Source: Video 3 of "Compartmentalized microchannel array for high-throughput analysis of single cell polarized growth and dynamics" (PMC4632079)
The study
The authors build a microfluidic chip that traps single conidia (spores) of the filamentous fungus Neurospora crassa and guides each hypha along its own narrow channel, so that growth, nuclei and gene expression can be followed in single hyphae.

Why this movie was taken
It is part of the test of whether the chip can be used to follow processes inside hyphae. Strain NMF617 expresses histone H1-RFP, which marks nuclei (bright on black, shown in greyscale). The view covers parts of two adjacent subapical compartments, behind the growing tip; compartments are separated by porated cross-walls called septa. The hypha grows in a channel 2.5 mm × 10 µm × 10 µm, fed with 10% glucose in Vogel's salts. Imaging used a 63× oil objective and an EMCCD camera, 1 s between images for 5 min. The first frame is fluorescence; the last is a bright-field view with no marker. There is no printed clock, scale bar or arrow for the tip direction.

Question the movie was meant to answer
How do nuclei in subapical compartments behave over a few minutes, in position and shape?

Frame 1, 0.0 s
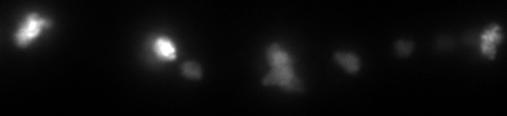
A Neurospora hypha is a tube of shared cytoplasm holding many haploid nuclei, divided by septa whose central pores can let cytoplasm, organelles and even nuclei pass. Turgor and pressure differences drive bulk flow, generally toward growing tips, while microtubules and motors such as dynein also pull on nuclei. In other work, subapical nuclei stretch and deform as these forces act on them. Histone H1-RFP binds chromatin, so the movie shows nuclei but not the septum, wall or cytoplasm. The experiment asks whether nuclei in two neighbouring compartments hold their places and shapes over five minutes.

At the start, the nuclei are spread singly or in small groups along the hypha, with long nucleus-free stretches such as the one in the close-up. Few are simple spheres: one near one end is drawn out and lobed, one at the other end has coarse, clumpy chromatin, and the large mid-field mass is either one distorted nucleus or several overlapping. H1-RFP signal differs greatly between nuclei, perhaps through unequal histone content or chromatin compaction, though depth of focus could also contribute. The irregular outlines suggest nuclei under mechanical load, but one frame cannot reveal motion, flow direction or which compartment each occupies.

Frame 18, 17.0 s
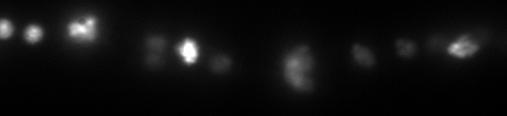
The nuclei do not hold their places, and the two parts of the view behave differently. From the lobed nucleus's end up to the long gap before the large mass, nearly everything advances toward mid-field: about four-fifths of the nuclear signal shifts that way, as a shared cytoplasmic flow would produce. Beyond the gap motion is mixed: the clumpy nucleus moves the opposite way and a dim one barely shifts. The drift is also uneven, since a round nucleus enters quickly behind the lobed one, then nearly stalls as its neighbour pulls away. One uniform flow cannot explain this. Local eddies, a septum between regions, or motors pulling individual nuclei could, but none is visible here.

Shapes change just as fast. The lobed nucleus travels with a narrow projection leading, as if pulled from the front, then broadens and shows a small dark round indentation, perhaps an unlabelled organelle pressing into it. The large mass loses its waist and becomes a crescent; at about twice the height of its neighbours it is more probably several overlapping nuclei than one soft nucleus. The entering nuclei are near-spherical, so deformation is not universal.

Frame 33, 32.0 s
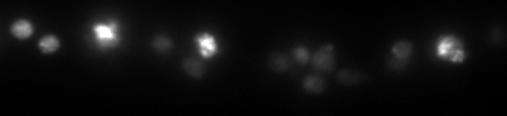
A dim nucleus squeezes through a narrow opening, most plausibly a septal pore. The one ahead of the bright nucleus nearly halts at 17–20 s, puts out a faint bead at 21 s, becomes a narrow-waisted dumbbell at 22 s, and by 24 s is a rounded body trailing only a thin tail, which then drifts on toward the large mass. The rear shrinks as the front grows, unlike division. In sexual hyphae of Neurospora, nuclei crossing septa stretch with the rear held at the pore (PMC8509652). No wall is visible here, and H1-RFP cannot tell flow from a motor's pull.

Others keep moving independently. Of two dim nuclei side by side behind it, one stays nearly put while the other slides forward to lie beside the bright nucleus. Farther along, two nuclei approach from opposite directions until they overlap.

The crescent mass proves to be a cluster: from about 24 s it loosens into several dimmer bodies, one drawn out as it leaves. Mitosis would not readily produce so many in seconds, though fragmentation cannot be excluded. The lobed nucleus speeds up after 22 s, loses its indentation, and trails a tapering tail that retracts as it becomes compact, as a deformable nucleus would when its load changes, though rotation or focus may contribute. The clumpy nucleus likewise rounds up, revealing patchy chromatin.

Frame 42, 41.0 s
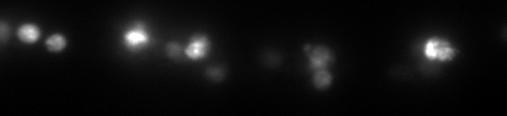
Nuclei now pass one another in opposite directions, suggesting more than one force along this stretch. Two large clumpy nuclei move against the majority: the mid-field one hovers, then reverses after about 36 s while a dim nucleus slides past it the other way. Farther along, the second clumpy nucleus advances as two dim ones slip toward and behind it. A plausible guess is that cytoplasmic flow carries the majority while motors on microtubules haul a few against it; neighbouring counterflows would look similar.

The brightest nucleus creeps, then accelerates after about 35 s with its leading end tapered, as expected of a soft body pulled from the front, though drag could also shape it and saturation hides its chromatin.

The bodies that overlapped earlier separate around 35 s, so they had not fused. The former cluster keeps thinning: one body moves away, and the remainder settles into a stacked pair, with another nucleus probably hidden by overlap.

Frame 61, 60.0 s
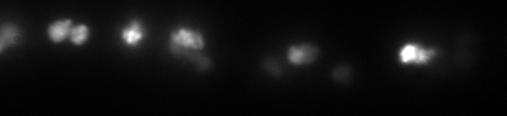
Nuclei are being pulled hard enough to stretch, and they recover within seconds. From 42 s the upper nucleus of the stacked pair draws out obliquely, with a small bright spot at its narrow leading end. Part of the resulting spindle is overlap: by 50–53 s a narrow neck marks off a second, smaller body between it and the partner, which detaches by 54 s. The leading nucleus is nevertheless elongated, and from about 54 to 58 s its tip springs back; by 60 s a compact bright nucleus lies against a dimmer one. That recoil favours a pull on the tip over drag alone. The spot may be chromatin near the spindle pole body, where motors could pull through microtubules; rotation could explain part of the change.

Direction is also reversible. The brightest nucleus advances toward the mid-field clumpy one, stalls at about 50–54 s with a knob on its side, then backs up toward two nuclei that have closed up and are accelerating toward it. Such opposed motion argues against a single steady stream. The far clumpy nucleus pauses, then resumes with a narrow trailing tail.

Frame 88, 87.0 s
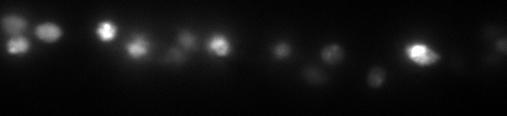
Nuclei here switch direction one at a time, which fits local pulls added to a general drift better than a reversal of the whole stream. The backing nucleus and the oncoming pair draw together by about 69 s without merging. The rear one then reverses, becomes ovoid and runs back toward nuclei entering at that end, while its two companions creep the other way. A small dim nucleus also turns back after about 78 s, moving fastest at the end, as a dimmer neighbour continues past it. Motors engaging and releasing could explain these turns, though small eddies remain possible.

The far clumpy nucleus drifts on, then reverses at about 74–78 s with its taper still on the same side, so its former tail now leads. Drag alone is thus a poor explanation for that shape; by 87 s it is blunter.

The nucleus that had backed up keeps a chromatin knob through its own reversal, then loses it as it shifts sideways and blurs, perhaps by rotation or defocus. The mid-field clumpy nucleus pulls clear with a tapered front and rounds up, leaving dim bodies behind.

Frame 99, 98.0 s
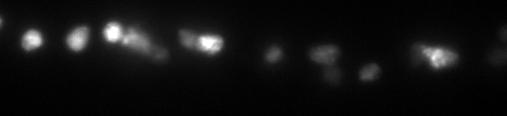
Nuclei in one stretch are now converging, which again points to locally opposed forces. The ovoid nucleus that had run back toward its end of the field reverses once more, moving fastest until about 91 s, and a rounder nucleus follows as their dim companion leaves the other way. Meanwhile the mid-field clumpy nucleus backs against a dim body. As it advances, the ovoid nucleus turns round, then elongates obliquely by 98 s; an ovoid body tumbling in shear would look like this, as would relaxation and renewed deformation.

Between these groups, the nucleus that had lost its knob draws out from about 94 s into a slanted body beside a bright round neighbour. Its far tip is a separate dim nucleus meeting it end to end, with a waist between them, so overlap supplies much of the apparent spindle; pulling or squeezing may supply the rest.

The far clumpy nucleus runs tapered end first, then stalls near 94 s with its front blunted and its rear narrowed toward a dim body. The taper therefore has not stayed on one side, suggesting changing load or rotation; the dim body is probably an uncovered neighbour.

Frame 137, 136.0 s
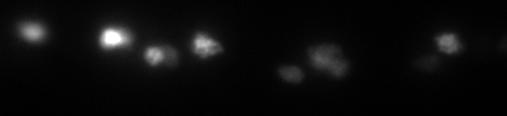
The dim nuclei now seem to follow antiparallel lanes that reverse nearly together. Until about 104–111 s, two of them along one side of the hypha drift toward the far clumpy nucleus while two nearer the opposite side creep back. All four then change direction, and they converge by 130 s before one slips past. The far clumpy nucleus and the dim body beside it also move in opposite directions, then both reverse around 117–123 s. My earlier view that nuclei switch one at a time is therefore weakened: circulating or sheared cytoplasm could couple these turns, though motors on opposing tracks remain possible.

The mid-field clumpy nucleus barely moves, resting within one nuclear diameter of where the dim nucleus squeezed through at 21–24 s, so a wall there may be holding it. The slanted body shortens by 111 s as its dim tip slides beneath it, so less overlap explains more of this than recoil. The ovoid nucleus reverses after 111 s and joins nuclei entering behind it. The bright round nucleus can be followed as one body until about 115 s; the glare at 117–120 s comes as it covers the slanted one, and the two separate by 124 s, without evidence of fusion.

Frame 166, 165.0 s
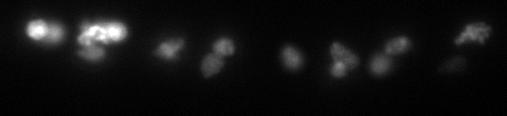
Neighbouring nuclei on the same side of the hypha now part company, so the lane idea fits only locally: from 136 to 146 s the small bright nucleus heads back toward the brightest group, while the dim one beside it ends up moving toward mid-field. Small eddies or separate motor pulls would allow this.

Farther along, a dim body leaves the mid-field cluster and meets one coming from the far end. They stall side by side after about 150 s, as opposed forces or crowding would produce.

I described the mid-field clumpy nucleus as held, but at 150 s it draws apart through a thin bridge and resolves into separate bodies. Uncovered overlap is likelier than division: one body backs away as a dim neighbour slides beneath it, while a small one settles beside the place where the dim nucleus squeezed through at 21–24 s.

Beside the brightest nucleus, a ragged, reticulate nucleus emerges and then backs away with it. The far clumpy nucleus also spreads from compact to ragged, suggesting chromatin is being stretched, though rotation could contribute. Nuclei brighten or dim within seconds, too fast for histone content to change; each image is scaled to its own brightest signal, so such shifts say little about H1-RFP.

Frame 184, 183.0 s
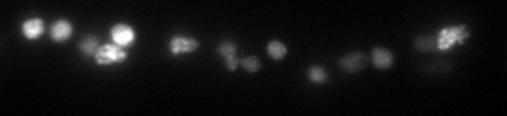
A second nucleus begins to pass through the same narrow place that one crossed at 21–24 s, most plausibly a septal pore. From 177 s a small bead appears ahead of the lower nucleus of the mid-field pair, joined by a faint neck, and by 183 s the bead has grown while the body behind it has shrunk. The neck lies where the earlier one did, to within about a tenth of a nuclear diameter, which makes an uncovered neighbour unlikely, though no wall is visible. This crossing is already slower than the first, and the upper nucleus of the pair stays behind.

Opposed movement continues. The small nucleus slips from under its ragged partner, fastest at 168–171 s, then nearly stalls, while the partner creeps the other way and rounds up. After 174 s the far clumpy nucleus runs toward mid-field, meeting a dim nucleus coming toward it.

The brightest group resolves into a smooth round nucleus, a reticulate one and a dim one. Several nuclei blur and resharpen while others stay crisp, so they lie at different depths. Yet within one image sharply focused nuclei still differ strongly in brightness, so real H1-RFP differences or uneven illumination must contribute.

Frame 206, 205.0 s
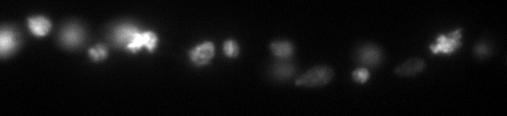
Nuclei keep sliding past one another at different depths, consistent with separate pulls or locally opposed flows. The reticulate nucleus moves across the smooth round one, which blurs as it leaves the focal plane. After 201 s they part quickly in opposite directions, leaving the reticulate nucleus bilobed, as if stretched by the pass. Overlap therefore explains much of the brief saturation. Farther along, the small bright nucleus runs under a dim spindle-shaped one going the other way, fastest after 194 s.

The second threading ends by 187 s, about ten seconds after it began: the rear body dwindles to a thin tail reaching back to the neck, then is gone, and the forward body is round and drifts on alone. A tail anchored at the neck fits completed passage better than a rear body slipping under its upper neighbour.

The far clumpy nucleus shuttles over a short range and ends drawn out obliquely, while a dim nucleus emerges from beneath it. The ragged nucleus compacts around a dark centre, possibly its nucleolus, whereas the smaller one it approaches barely moves, waiting beside the passage.

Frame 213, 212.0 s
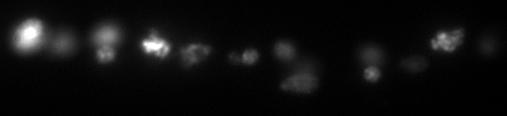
A third nucleus squeezes through the same place as the earlier two, so a fixed pore, most plausibly that of the septum between the two compartments, is now the best explanation. The small nucleus beside the ragged one, which has waited there since about 150 s, stays narrow and upright until 208 s. By 210 s a bead lies on its mid-field side; the bead grows as the rear body shrinks, and by 212 s only a faint remnant trails it. No other nucleus was beside it to be uncovered, and it goes the same way as the others, toward the far end. In sexual hyphae of Neurospora, nuclei threading septa look briefly split in the same way (PMC8509652). The wall itself remains unseen.

Near the end of the field, a sharply focused nucleus stalls, points a taper toward an incoming deeper nucleus, then moves that way taper first after about 208 s, as a pull at its front would produce. Their combined glare is overlap. Opposed movement persists: the dim spindle-shaped nucleus moves back and becomes rounder while the small bright one advances, and the far clumpy nucleus stays nearly still.

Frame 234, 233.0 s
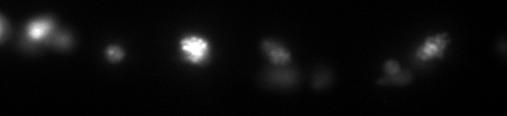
The small nucleus seems to finish its squeeze and recover its shape. The trailing remnant is reduced to a point by 216 s, and by 219 s the nucleus is round and nothing is left behind. That further favours one nucleus threading a gap over an uncovered neighbour, although the septum is still unseen. The nucleus then meets a dim round one, and by 230–233 s they overlap as one oblique body, with no evidence of fusion.

The reticulate nucleus advances toward mid-field as the ragged nucleus backs into it. The ragged one is lost in its glare by about 222 s and does not reappear behind. The pair probably travel stacked, which may explain the larger, brighter body, though tight contact could look similar. Its patchy chromatin keeps a notch on one side, perhaps where an unlabelled structure presses.

Opposed drift continues. The blurred nucleus retreats while the small sharp one beside it stalls after 219 s. The far clumpy nucleus creeps back toward mid-field and tilts, and the dim one near it reverses to overlap the small bright nucleus.

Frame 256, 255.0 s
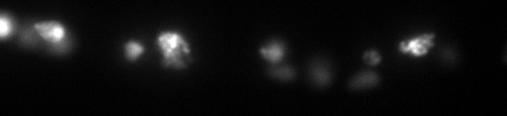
The pair of nuclei I took to be travelling stacked now seems to come apart, supporting that reading. From about 240 s a dimmer, ragged body emerges behind the bright reticulate nucleus as it reverses and backs out of mid-field, and by 255 s the two extend across the hypha. One nucleus tilting partly out of focus could look similar. The small sharp nucleus in its path barely moves until 251 s, then darts toward it with its front pointed, as a sudden pull would produce.

The oblique body made by the threaded nucleus and its neighbour splits into two spheres by 237 s, then overlaps again, so they had not fused. Beneath them two deeper nuclei converge, overlap and separate; whether they passed or rebounded is unclear.

The far clumpy nucleus moves outward, reverses after 240 s, and runs back fastest to 248 s. Its chromatin splays into strands, perhaps aligned by stretching, and a dim nucleus is left behind. Nearby, a dim nucleus slides off taper first until 240 s, then slows and rounds somewhat.

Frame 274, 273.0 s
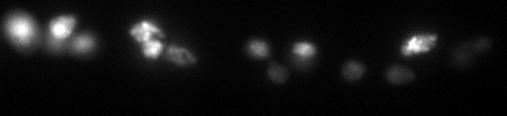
The pair I read as stacked is now clearly two nuclei: the reticulate one backs away rapidly after about 264 s, leaving its ragged partner almost in place, drawn out obliquely. The small nucleus does not keep darting. It loses its pointed front and nearly stops by 258 s, then creeps forward and slips past the reticulate nucleus, with only transient overlap. The reticulate nucleus ends with a trailing arm around a dark gap, as if dragged past an obstruction or deformed by the close pass.

The antiparallel-lane pattern returns locally. Along one side, two deeper nuclei drift together toward the far end, while the small bright nucleus on the other side runs toward mid-field, accelerating after 264 s. Counterflow could couple such motion, but this acceleration, without matching speed in its neighbours, suits an added individual pull, probably by motors. The far clumpy nucleus moves outward, pauses, returns and becomes more compact. Near the opposite end, a tapered nucleus rounds up as it slows and a dim companion slides out ahead, again suggesting that the deformation is reversible.

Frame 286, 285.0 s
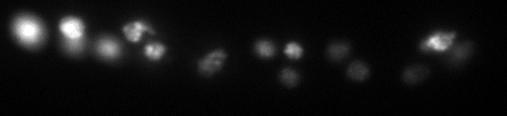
A shared drift toward the far end appears in most nuclei during the last few seconds, as cytoplasmic flow would produce, while a few still behave individually. The near part also drifted together at the start, but now the nuclei beyond the place where three squeezed through join in. The far clumpy nucleus hardly moves until 279 s, then accelerates outward toward a dim body that had been coming inward. It stays oblique throughout, so this speed alone does not reshape it. The blurred nucleus at the opposite end also starts moving late, but the reticulate nucleus backs up, then stalls with its arm still attached.

The ragged nucleus, nearly left in place before, now moves quickly into mid-field and slows after about 279 s, its front about one nuclear diameter short of that passage, as its long axis swings to the opposite slant, either tumbling in shear or turning as it meets resistance. The small bright nucleus runs on until 277 s, then reverses and rounds up. A deeper nucleus slides out from beneath it in the other direction, fastest around 277–281 s. That matching countermovement weakens my case for an individual motor pull, since local shear could move both.

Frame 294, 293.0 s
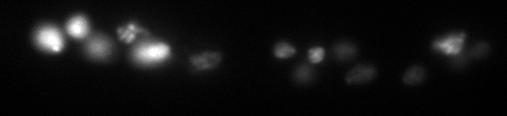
The drift toward the far end continues in several nuclei, but the ragged and reticulate nuclei back up against it, so local forces still add to any shared flow. The blurred nucleus at the near end speeds up after about 290 s and draws out obliquely, with a small bright bead at its leading edge by 292 s. This recalls the tip spot on the nucleus stretched at 42–54 s and modestly supports a pull at one point, perhaps by motors near the spindle pole body, although refocusing could also have exposed a chromatin clump.

Another deep nucleus runs up to the small sharp one, which has nearly stalled, and by 293 s they overlap in shared glare without evidence of fusion. The ragged nucleus slows after 290 s as its long axis turns along the hypha, further suggesting tumbling in shear. At mid-field, three nuclei move outward together, as local flow would carry them, while the dim nuclei ahead hardly travel; one elongates in place, so deformation does not require net movement.

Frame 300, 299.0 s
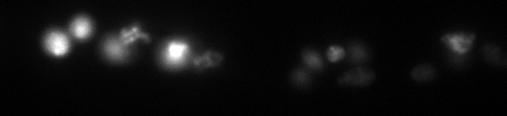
Flow toward the far end still carries most nuclei, but its strength differs across the hypha. In mid-field the three nuclei along one side all move outward. The rearmost goes fastest and slides past a dim nucleus on the opposite side, which creeps back along with another beneath the group. Side-by-side countermotion over six seconds suits local shear, although motors on opposed tracks remain possible. Farther out, a nucleus on that opposite side also moves outward, so any lanes are only local.

Nearer the other end, the deep nucleus catches up with the small sharp one and by 297 s lies almost directly beneath it. The stack advances toward the nearly stationary ragged nucleus, and its glare is overlap, not fusion. A second deep nucleus speeds up after 296 s and slips under the reticulate one, whose arm persists. The obliquely stretched nucleus becomes rounder while still moving and its bead grows less distinct, consistent with recoil or refocusing. The far clumpy nucleus turns from oblique to roughly triangular.

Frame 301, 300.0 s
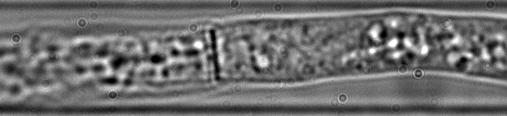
The bright-field view finally shows the septum: a dark wall crosses the hypha, so the near-end nuclei and those from mid-field outward occupied two compartments. Nuclear signal vanishes only because the imaging mode changed.

The wall cannot simply be laid over the nuclei, because the two views do not register: paths the nuclei took would fall outside the hyphal outline. The nuclei mark it better. All three squeezes, starting at 21, 177 and 209 s, necked at one place, and nuclei came up to it from both sides but crossed only by threading. That is how a wall with one small pore should act, so this is probably the septum, about one and a half nuclear diameters beyond the wall as drawn. The ragged nucleus was then still in the near compartment a second ago, about one nuclear diameter short of the pore.

All three crossings went toward the far end, as flow through the pore or a pull from that side would produce. In Neurospora, Woronin bodies, the pore plugs, are tethered to the cortex, keeping pores clear (PMC2694278). The septum cannot explain countermovement within a compartment, where local flow or motors are still needed.

Rounded, probably vacuolar bodies crowd the far compartment and could obstruct nuclei or deflect flow, but their position relative to the nuclei is uncertain.

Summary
A Neurospora hypha shares one cytoplasm across compartments joined by septal pores, so nuclei can be carried by flow, hauled by motors along microtubules, or held by obstacles. In this movie they never settled. In the near compartment most drifted toward the septum for the first 41 s while motion beyond it was mixed; afterwards nuclei reversed, passed and paused, some singly and some nearly together (104–123 s), until both compartments drifted toward the far end from about 279 s. One nucleus stretched and its tip sprang back (42–58 s). Large masses repeatedly resolved into separate nuclei, so apparent mergers were overlap.

Three nuclei threaded a narrow neck, at 21–24, 177–187 and 209–216 s, all at the same place and all toward the far end. Bright-field at 300 s confirmed a septum. That view does not register with the nuclei, so the shared neck, which nuclei crossed in no other way, is the better marker of the pore. A bias toward the far end with local counterflow or individual pulls fits best, but H1-RFP shows neither cytoplasm nor motors.

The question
Subapical nuclei are mobile and deformable: over minutes they shuttle, pass, pause, reverse and occasionally cross a septum, while changing between round, ovoid, tapered, stretched and ragged forms. The movie answers clearly that they hold neither position nor shape. Over the whole record 56% of nuclear signal in the near compartment moved toward the far end and 27% away; beyond the septum it was 49% and 36%. In the authors' movie of an apical compartment, by contrast, only 5% moved against the tipward stream. The squeezes at 22, 183 and 210 s show both deformation and recovery. How individual nuclei behave is answered only partly, because overlap and focal depth obscure identities and some shape changes. The driving force and the tip direction are not established.

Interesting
1. Nuclei pass the septal pore one at a time, in about 3 to 10 s, and one waited beside it for nearly a minute while another went through. Passage is fairly secure, since three necks coincide to about a tenth of a nuclear diameter; the single direction is not, with only three cases. In sexual hyphae of Neurospora, nuclei also stretch at septa, and there the authors favoured motors over flow (PMC8509652). Label the septum and an inert cytoplasmic tracer with H1-RFP, then depolymerise microtubules: passages that persist with the tracer would be flow.

2. Similarly sharp nuclei differ strongly in H1-RFP and chromatin texture within one image (183 s). The difference is fairly secure, its cause is not; changes over time cannot be compared because each image is scaled separately. Cell-cycle stage, mixed nuclear genotypes or compaction could explain it. Use unscaled images with a DNA stain and a cell-cycle marker.

3. Net nuclear movements in the two compartments were unrelated until about 279 s, then ran together. A septum that limits flow, followed by a stronger pressure difference, could do this; confidence is low, from one transition. Follow tracer flow on both sides of a septum for longer, with imposed osmotic steps.

